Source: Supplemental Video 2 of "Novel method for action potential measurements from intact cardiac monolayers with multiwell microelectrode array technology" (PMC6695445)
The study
The authors culture beating cardiomyocyte monolayers on planar microelectrodes in multiwell plates. They test an electrical treatment, called "LEAP induction", meant to change how the cells couple to the electrodes, and ask what it does to the recorded voltage.

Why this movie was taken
To show cell contraction and electrode voltage together before and after the treatment. Left: label-free bright field at 4x of the cell layer; the paper identifies planar microelectrodes in the plate, seen here as black discs with dark leads. Right: two voltage traces (green), numbered 12 and 13; which disc gives which trace is not stated. Captions read "Before LEAP Induction" and "After LEAP Induction". The study's standard treatment is an alternating square wave (+/- 1 V, 8.33 kHz) for 10 min, delivered to individually selected electrodes. The cell line, voltage scale, frame interval and scale bar are not given; most of the study uses human iPSC-derived cardiomyocytes.

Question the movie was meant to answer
Do the contraction pattern of the cell layer and the voltage at each electrode differ before and after the treatment, and if so, where and how?

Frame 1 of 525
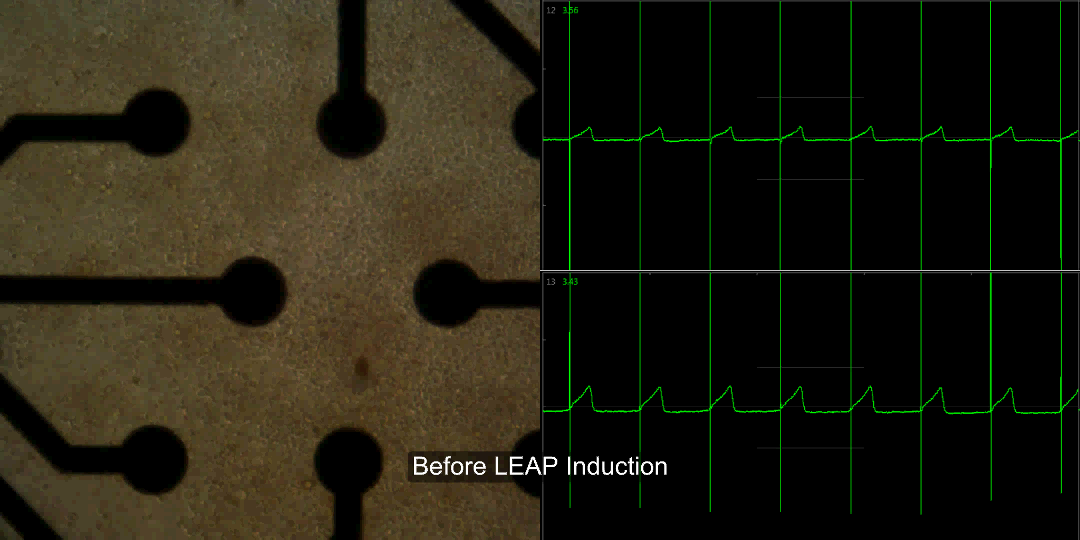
The system is a confluent sheet of cardiomyocytes, probably human iPSC-derived, grown over planar microelectrodes. In such sheets, pacemaking cells fire spontaneously and gap junctions pass the depolarisation from cell to cell. Sodium channels drive the fast upstroke, L-type calcium current sustains the plateau and triggers calcium release and shortening, and potassium currents repolarise the membrane. An electrode beneath intact cells senses only the current leaving them through the narrow cleft, so it records a field potential, roughly a derivative of the action potential: a sharp spike at the upstroke, little during the plateau, and a small repolarisation wave.

The sheet is now in this untreated state and beating steadily. Both electrodes record brief, mostly biphasic spikes at even intervals and in step, so one excitation appears to reach both sites on each beat. Each spike is followed by a low ramp that ends abruptly, larger on 13 than on 12; it probably marks repolarisation, though movement of contracting cells could contribute. The size difference may reflect how tightly cells seal over each electrode. The cell layer looks continuous around the discs, but a single still cannot show contraction.

The experiment asks whether LEAP alters this cell–electrode coupling, perhaps by tightening the seal or permeabilising the membrane locally, and whether beating survives it.

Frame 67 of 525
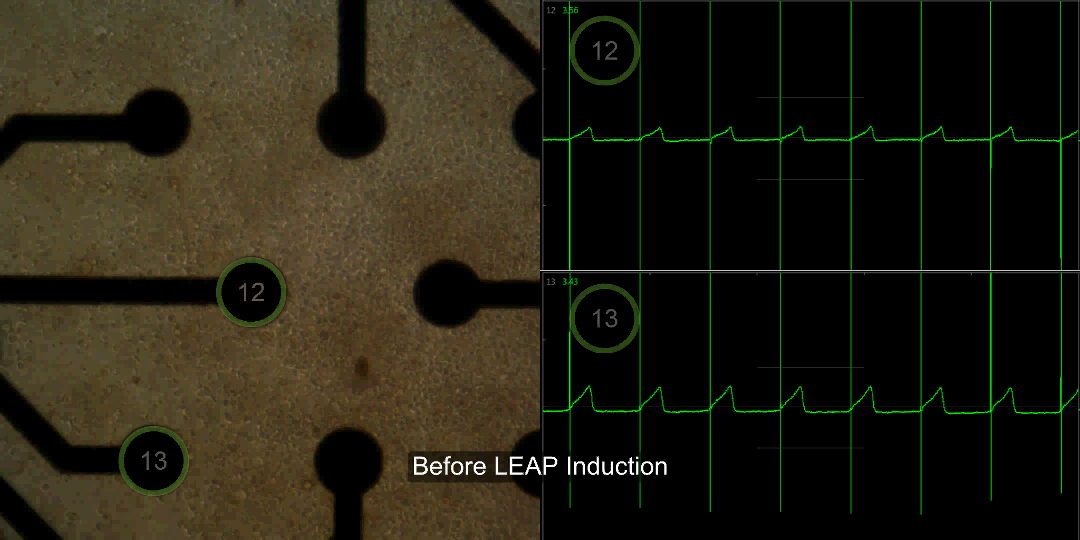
The sheet contracts visibly in this interval. It settles from a beat already under way at the start, rests, then shortens again at about frames 46–61. Nearly all of the layer takes part, so depolarisation is reaching contractile cells throughout the field. The movement is tiny, at most about 1% of an electrode's diameter, while the electrodes stay still, as expected of cells bound to their neighbours and to the plate. Cells first draw together between the electrodes, then swing back slightly beyond their resting positions. Such uneven pulling probably means that regions differ in strength or timing. The traces are a held recording, so no filmed contraction can be matched to a particular spike.

The labels show that 12 and 13 are neighbouring electrodes under the same continuous layer. Their matched spikes therefore fit one wavefront crossing a short, gap-junction-coupled distance, too quickly for this sweep to show its direction.

At both sites the ramp ends about a third of the way through the cycle, which suits repolarisation ending the plateau. Its larger size at 13 probably reflects local cell–electrode contact. Together they form the paired baseline for judging LEAP.

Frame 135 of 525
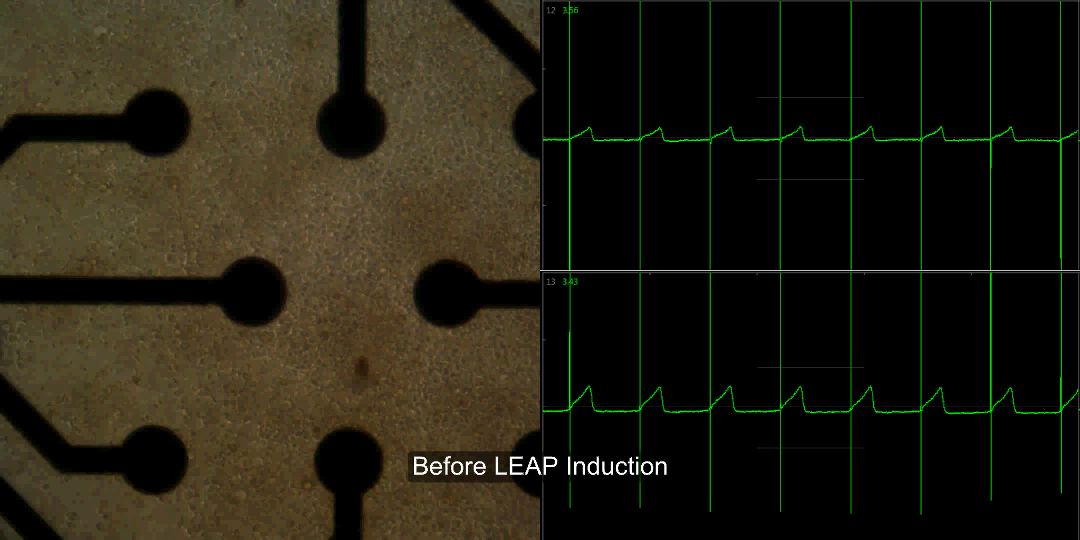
The untreated sheet contracts once more, at about frames 96–111, with the same inward-then-outward movement as the previous beat and a quiet rest on either side. Onsets are about 50 frames apart and most of the layer moves within the same few frames, so excitation–contraction coupling is working across the sheet before treatment. Cells near 12 move slightly more than those near 13, but both shorten on this beat. The voltage recording remains the same held stretch.

The traces weaken my earlier explanation of the larger ramp at 13. The value printed with each trace, probably an amplitude, is almost the same at the two sites (3.56 at 12, 3.43 at 13), yet the ramp at 12 is only about half as tall if the panels share a scale. A tighter seal alone should enlarge spike and ramp together. Nor does the ramp simply follow local movement, since 12 has the smaller ramp but the slightly larger movement. The ramp may therefore reflect local differences in repolarising current. Any effect of LEAP should be judged against each electrode's own baseline.

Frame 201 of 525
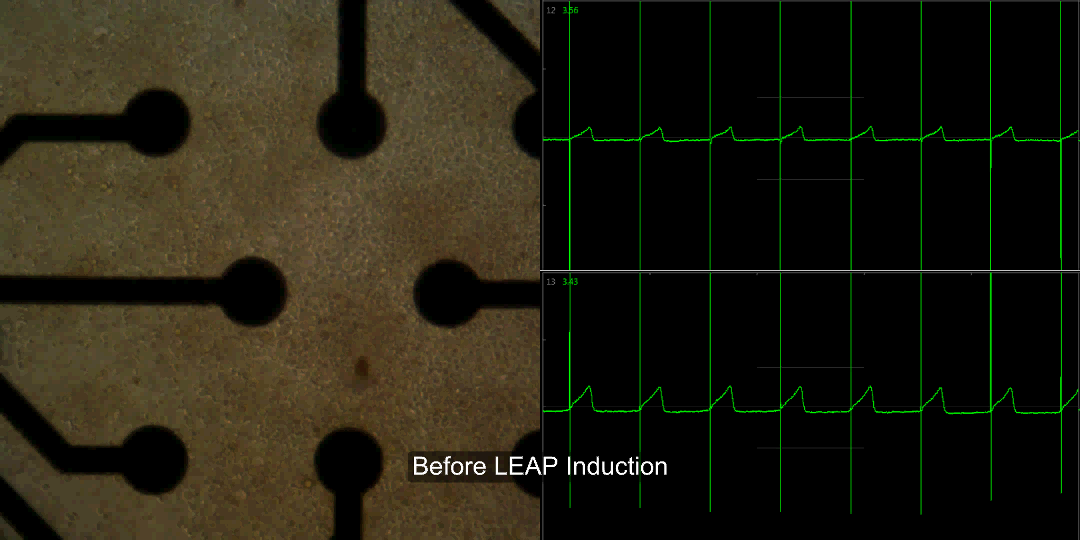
The untreated sheet keeps beating: it contracts at about frames 146–165 and begins to shorten again at about frame 201. The spacing stays near 50–55 frames, and each contraction repeats the same pattern of cells drawing together and then swinging back. Mechanical output is thus steady, as expected when calcium release and reuptake recover fully between beats.

The held traces refine the ramp. At both sites it climbs from just after the spike and then falls quickly, whereas a typical field potential is nearly flat through the plateau and has a separate repolarisation wave. The ramp therefore spans the excited phase, and its fall is the likelier sign of repolarisation. The climb could be slow current across the cleft or contraction-related movement. The layer moves for about a third of each filmed cycle, as long as the ramp lasts, so duration alone cannot separate these. In another movie of this study, however, cells contract clearly beside an electrode whose trace is almost flat after the spike, so contraction does not by itself create a large ramp.

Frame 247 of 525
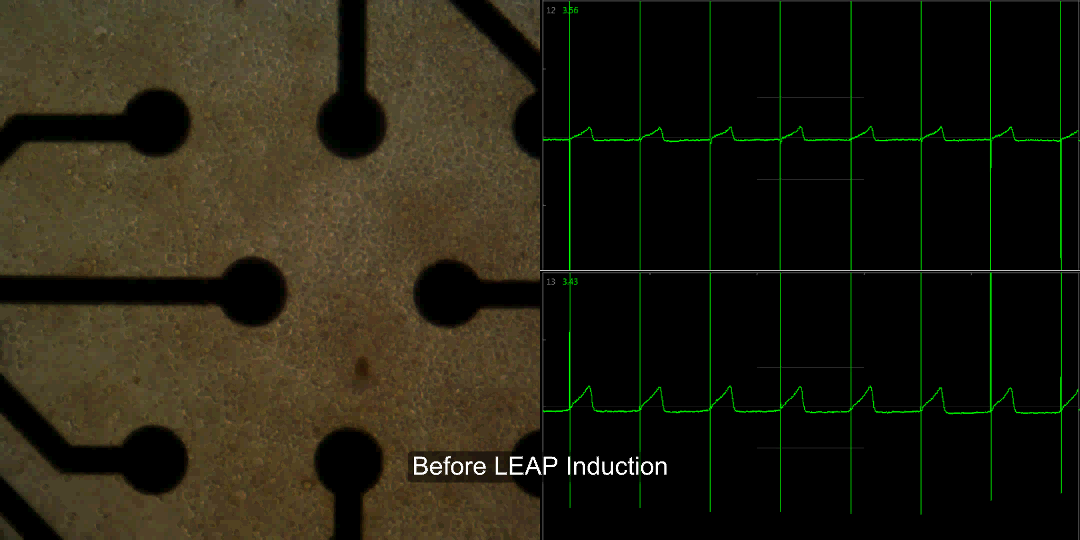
The sheet completes the contraction that began just before, is relaxing by about frame 216, and then rests to the end of the interval. Across the untreated film the contractions are regular, about 52 frames apart, and similar in size, so this is a stable mechanical baseline. The held recording adds no new beats.

Within that recorded stretch, the ramp reaches nearly the same height and ends at nearly the same point in each complete cycle at both sites. If its fall marks repolarisation, the excited phase lasts about equally long from beat to beat, as expected when calcium and potassium channels recover fully between evenly spaced beats. The upstroke spike still dwarfs this slow phase, which fits electrodes that sense mainly fast current through the cleft rather than membrane voltage itself. If LEAP gave an electrode better access to membrane voltage, I would expect a sustained plateau to grow relative to the spike. Work with mushroom-shaped electrodes suggests that this needs both a tighter seal and a more conductive membrane facing the electrode [PMC5902558], although a seal alone can enlarge the field potential.

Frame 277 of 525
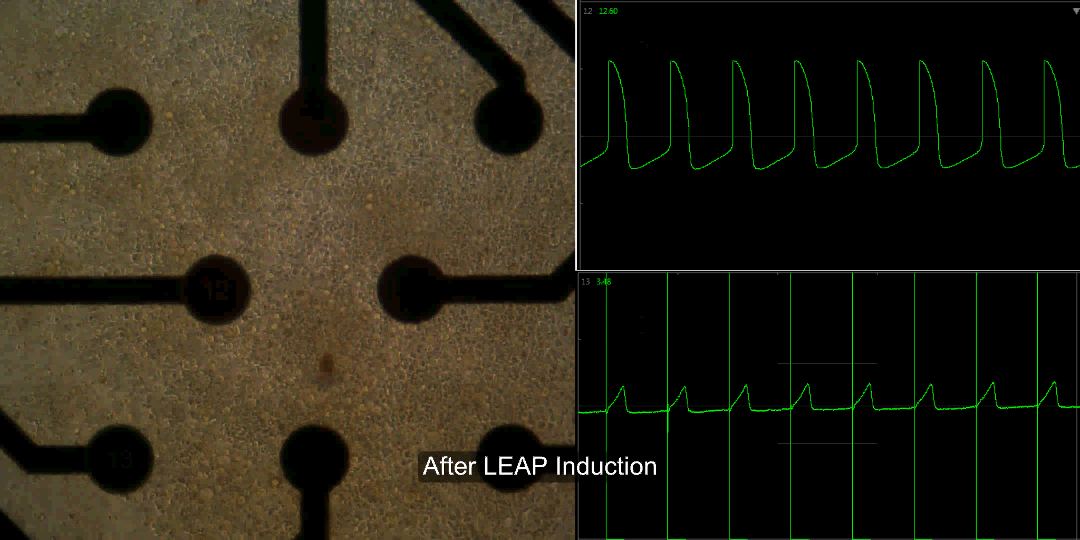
The cells over electrode 12 now give a signal shaped like an action potential: a near-vertical upstroke, a sloping plateau, rapid repolarisation and a slow climb to the next beat. The film is blank between the two states, so the treatment itself is not shown. At 13 the spike and ramp remain, so the change is local, probably because only 12 was treated; another study using LEAP stimulated only half the electrodes in each well [PMC8755773]. The value printed with the trace, probably amplitude, rises from 3.56 to 12.60 at 12 but only from 3.43 to 3.48 at 13. This favours greater electrical access to membrane voltage through a tighter seal, local permeabilisation or both. Another movie of this study, captioned as spontaneous LEAP, shows a similar waveform, so the shape alone does not prove that pores were opened.

The two sites still pair beat for beat, and the sheet stays continuous around the discs. Intervals are about 5% shorter at both, if the time ticks match. Repolarisation at 12 coincides with the ramp's fall at 13, supporting my reading of that fall. The climb at 12 is probably diastolic depolarisation, though amplifier filtering could add slope. Contraction cannot be judged from these few frames.

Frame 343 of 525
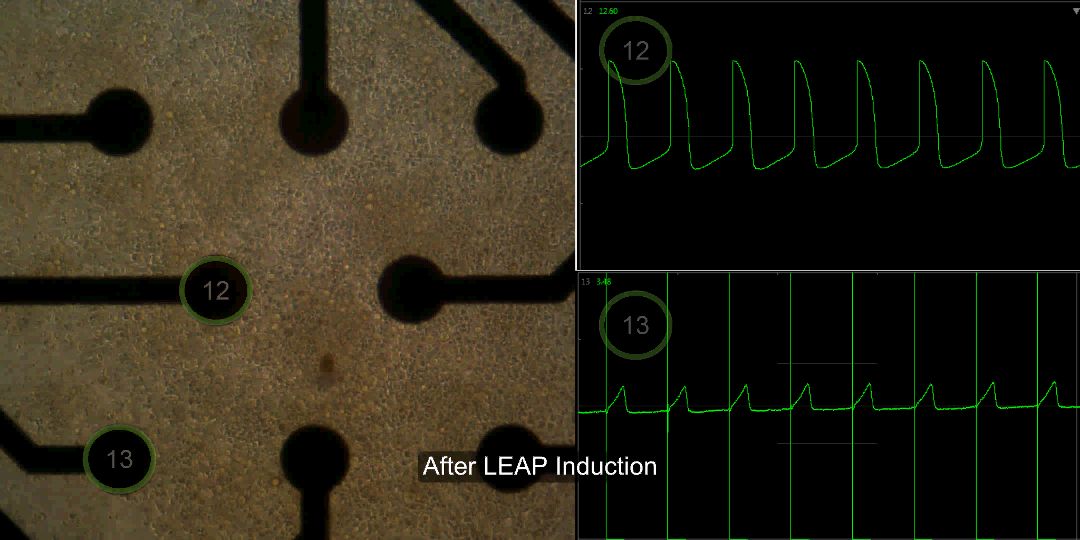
The sheet still contracts after treatment: it shortens at about frames 302–315 and again from about 337. Most of the layer takes part, so LEAP has not stopped excitation–contraction coupling. The movement is largest and most altered beside 12. Cells on the side facing away from 13 are first pulled away from 12, then swing toward it by about 1% of its diameter; before treatment that second swing was several times smaller. Cells near 13 move only slightly more than before. Prolonged or stronger shortening of cells over 12 could produce this, but altered adhesion or recoil is also possible.

The same held beats stay on display, and the action-potential-like signal at 12 is absent about three disc diameters away at 13, which fits an effect on cells at the electrode rather than a sheet-wide change in excitability.

Comparing the sites refines my reading of the ramp. While voltage at 12 falls ever faster from its peak, 13 climbs, then drops as 12 completes repolarisation. That roughly matches a sign-reversed rate of change, as expected from an electrode sensing cleft current. The climb probably reflects potassium currents increasingly outweighing calcium current, though movement remains possible.

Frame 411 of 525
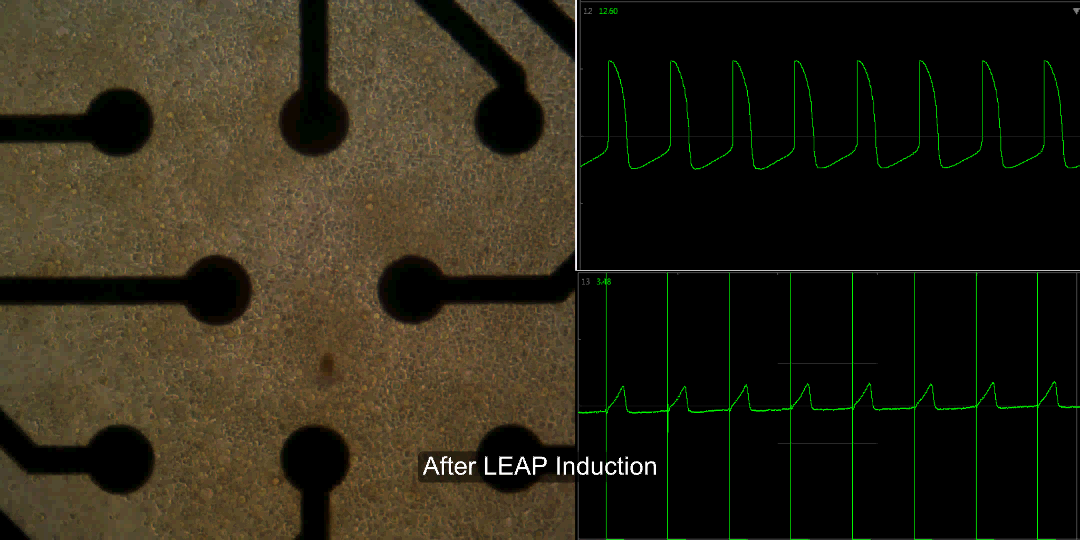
The sheet relaxes from one contraction by about frame 350, contracts fully at about 375–386 and starts again near 410. Each beat repeats the altered movement beside 12: cells on the side away from 13 move off the electrode and then back toward it. The altered mechanics therefore persist over successive filmed beats, while the unchanged traces are one held stretch and say nothing about how long the electrical effect lasts.

With the labels gone, the cells bordering electrode 12 can be seen as a continuous layer without a gap or obvious rounding, much like those around 13. With the continuing movement, this argues against gross detachment or death at the edge of 12, although the opaque disc hides the cells directly over it. All the complete action-potential-like beats at 12 also reach almost the same peak and trough, so electrical access was stable across this short stretch. In another study of electroporated human iPSC-cardiomyocytes, the signal shrank and returned to an extracellular shape as pores presumably resealed [PMC7613763].

Each upstroke at 12 is preceded by a brief upward bend at the end of the slow climb. This could be pacemaker depolarisation approaching sodium-channel threshold, or gap-junction current arriving from already excited neighbours.

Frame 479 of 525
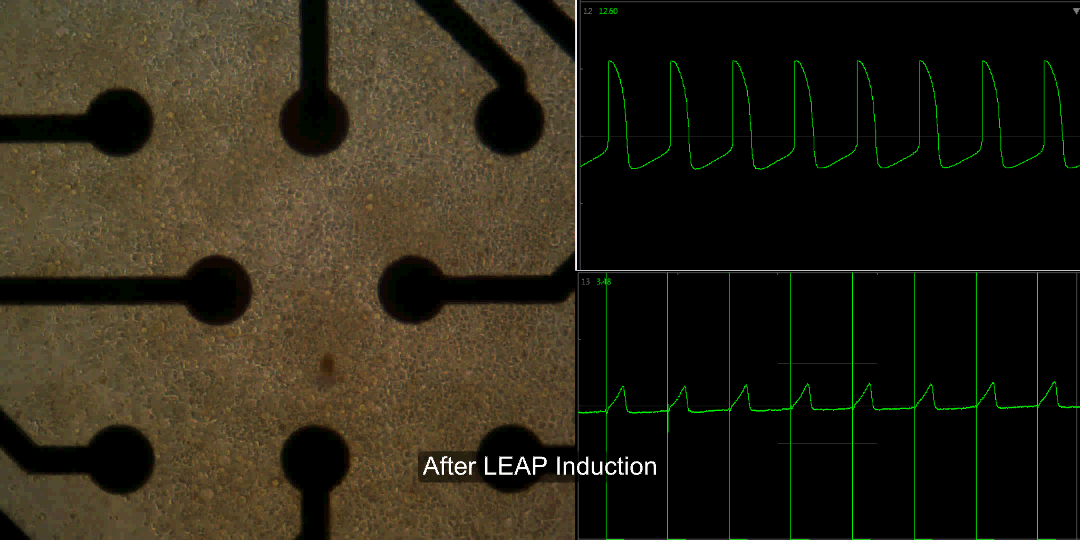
The sheet completes the contraction begun just before and contracts again at about frames 445–456, with onsets about 35 frames apart. The movement again spreads through most of the layer and again swings toward 12 late in the beat, so contraction continues as a coordinated sheet-wide event with a local difference beside 12. Filmed intervals are about 30% shorter than before treatment, far more than the 5% in the traces. Film and traces therefore probably do not share one clock, and I would not read this as a true rate change.

Each action potential at 12 in the held recording pairs with one spike at 13, so activation is still one-to-one, but the offset between them widens slightly along the sweep. Repolarisation at 12 and the ramp's fall at 13 separate similarly, so a difference of about 1% in time scale between the panels is likelier than conduction slowing beat by beat. The traces cannot show which site activates first.

The steady diastolic climb at 12 would fit weak inward-rectifier potassium current, which is often blamed for automaticity in iPSC-cardiomyocytes [PMC6990378] but is not weak in every preparation [PMC5918194]; filtering remains an alternative.

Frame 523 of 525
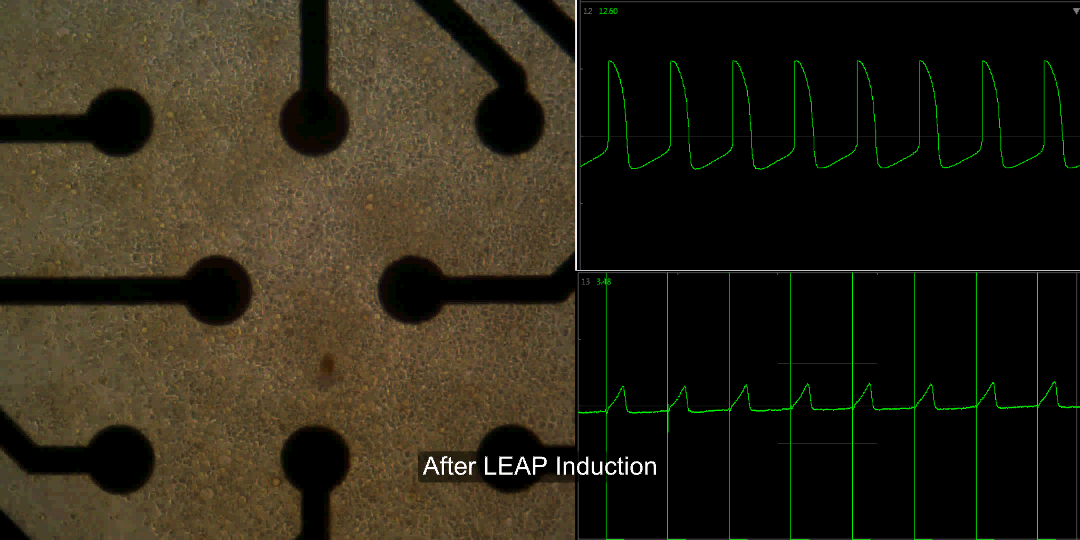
The sheet is still beating as the movie ends: it contracts at about frames 481–496 and begins another contraction near 520. Cells beside 12 again swing toward that electrode late in the completed beat, though less far than in the earlier treated beats. The local movement is therefore repeatable, but its lifetime and cause remain open. The traces are still held.

They add one point about access. Each beat at 12 passes from upstroke into a rounded plateau without a visible extracellular-type spike on top, so the signal there seems dominated by membrane voltage rather than fast cleft current. That fits a tight seal combined with a more conductive membrane facing the electrode, but does not show that pores were opened. The plateau slopes down early, without a clear notch. That could reflect little transient outward potassium current or filtering by the recording chain, so the shape should not be read as true membrane voltage.

Overall, the voltage changed in form at 12 but not at 13, and paired beats persisted at both. Contraction also persisted across the layer, with its clearest change in pattern beside 12 rather than 13.

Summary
The cardiomyocyte sheet, probably human iPSC-derived, fires rhythmically and contracts visibly both before and after LEAP; gap junctions presumably carry each excitation between sites. An electrode beneath intact cells senses mainly current in the cell–electrode cleft. Accordingly, in the untreated state (frames 1–250), both 12 and 13 show sharp spikes followed by a low ramp, whose climb and fall probably reflect developing and completed repolarisation. The cells contract about every 52 frames, moving at most about 1% of an electrode's diameter.

After LEAP (from frame 276, following blank frames that omit the treatment), cells at 12 give an action-potential-like signal with a steep upstroke, sloping plateau, rapid repolarisation and slow diastolic climb. Cells at 13, about three disc diameters away, keep the spike and ramp. LEAP has probably improved local electrical access to membrane voltage at 12, through a tighter seal, a more conductive membrane or both. A similar signal captioned as spontaneous LEAP in another movie of the study means that the waveform alone does not prove permeabilisation. Beats stay paired one-to-one, and the layer keeps contracting and remains continuous around the discs, so the cells remain excitable and probably coupled. Each trace is one held stretch.

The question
Yes, for voltage: at 12, field-potential spikes become action-potential-like beats, and the printed value, probably amplitude, rises from 3.56 to 12.60. At 13 the waveform type is unchanged and the value stays near 3.4–3.5, so the effect is local; that only 12 was treated is my inference. Electrical intervals are regular and about 5% shorter afterwards, if the time ticks match.

Contraction persists across the layer: complete beats start at about frames 46, 96, 146–150 and 201 before, and 302, 337, 375, 410, 445 and 481 after. Its pattern differs most clearly beside 12. There, cells on the side away from 13 swing toward 12 late in all six complete treated beats, by up to about 1% of its diameter, against about 0.2% before. Cells near 13 change little. Movement also grows beside one electrode without a trace, whose treatment is not stated. Filmed beats are about 30% closer together afterwards, but the traces shorten far less, so a true rate change of that size is unlikely. The cause and duration of both effects are untested.

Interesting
1. The ramp at 13 climbs as voltage at 12 falls, and drops as 12 completes repolarisation. The ramp may therefore report repolarising current and give action potential duration without access to membrane voltage. I am moderately confident: before LEAP, 13 had the larger ramp but the smaller local movement, yet contraction could still contribute. Recording both signals from one site, with blebbistatin to stop contraction and an hERG blocker to delay repolarisation, would test this.

2. The late swing toward 12 suggests that LEAP changes mechanics as well as recording. Cells over 12 might stay shortened longer, perhaps because calcium enters through a leaky membrane, or their adhesion might change. I am moderately confident in the local change but not in its cause, since time and refocusing also separate the two films. Calcium imaging and motion tracking around treated and sham-treated electrodes would test it.

3. Voltage at 12 climbs steadily between beats, perhaps because weak inward-rectifier current permits pacemaker depolarisation. My confidence is low to moderate: that current is not weak in every iPSC-cardiomyocyte preparation [PMC5918194], and filtering or leak could add slope. Patch clamp or voltage dye, with ivabradine to block pacemaker current, would separate these.

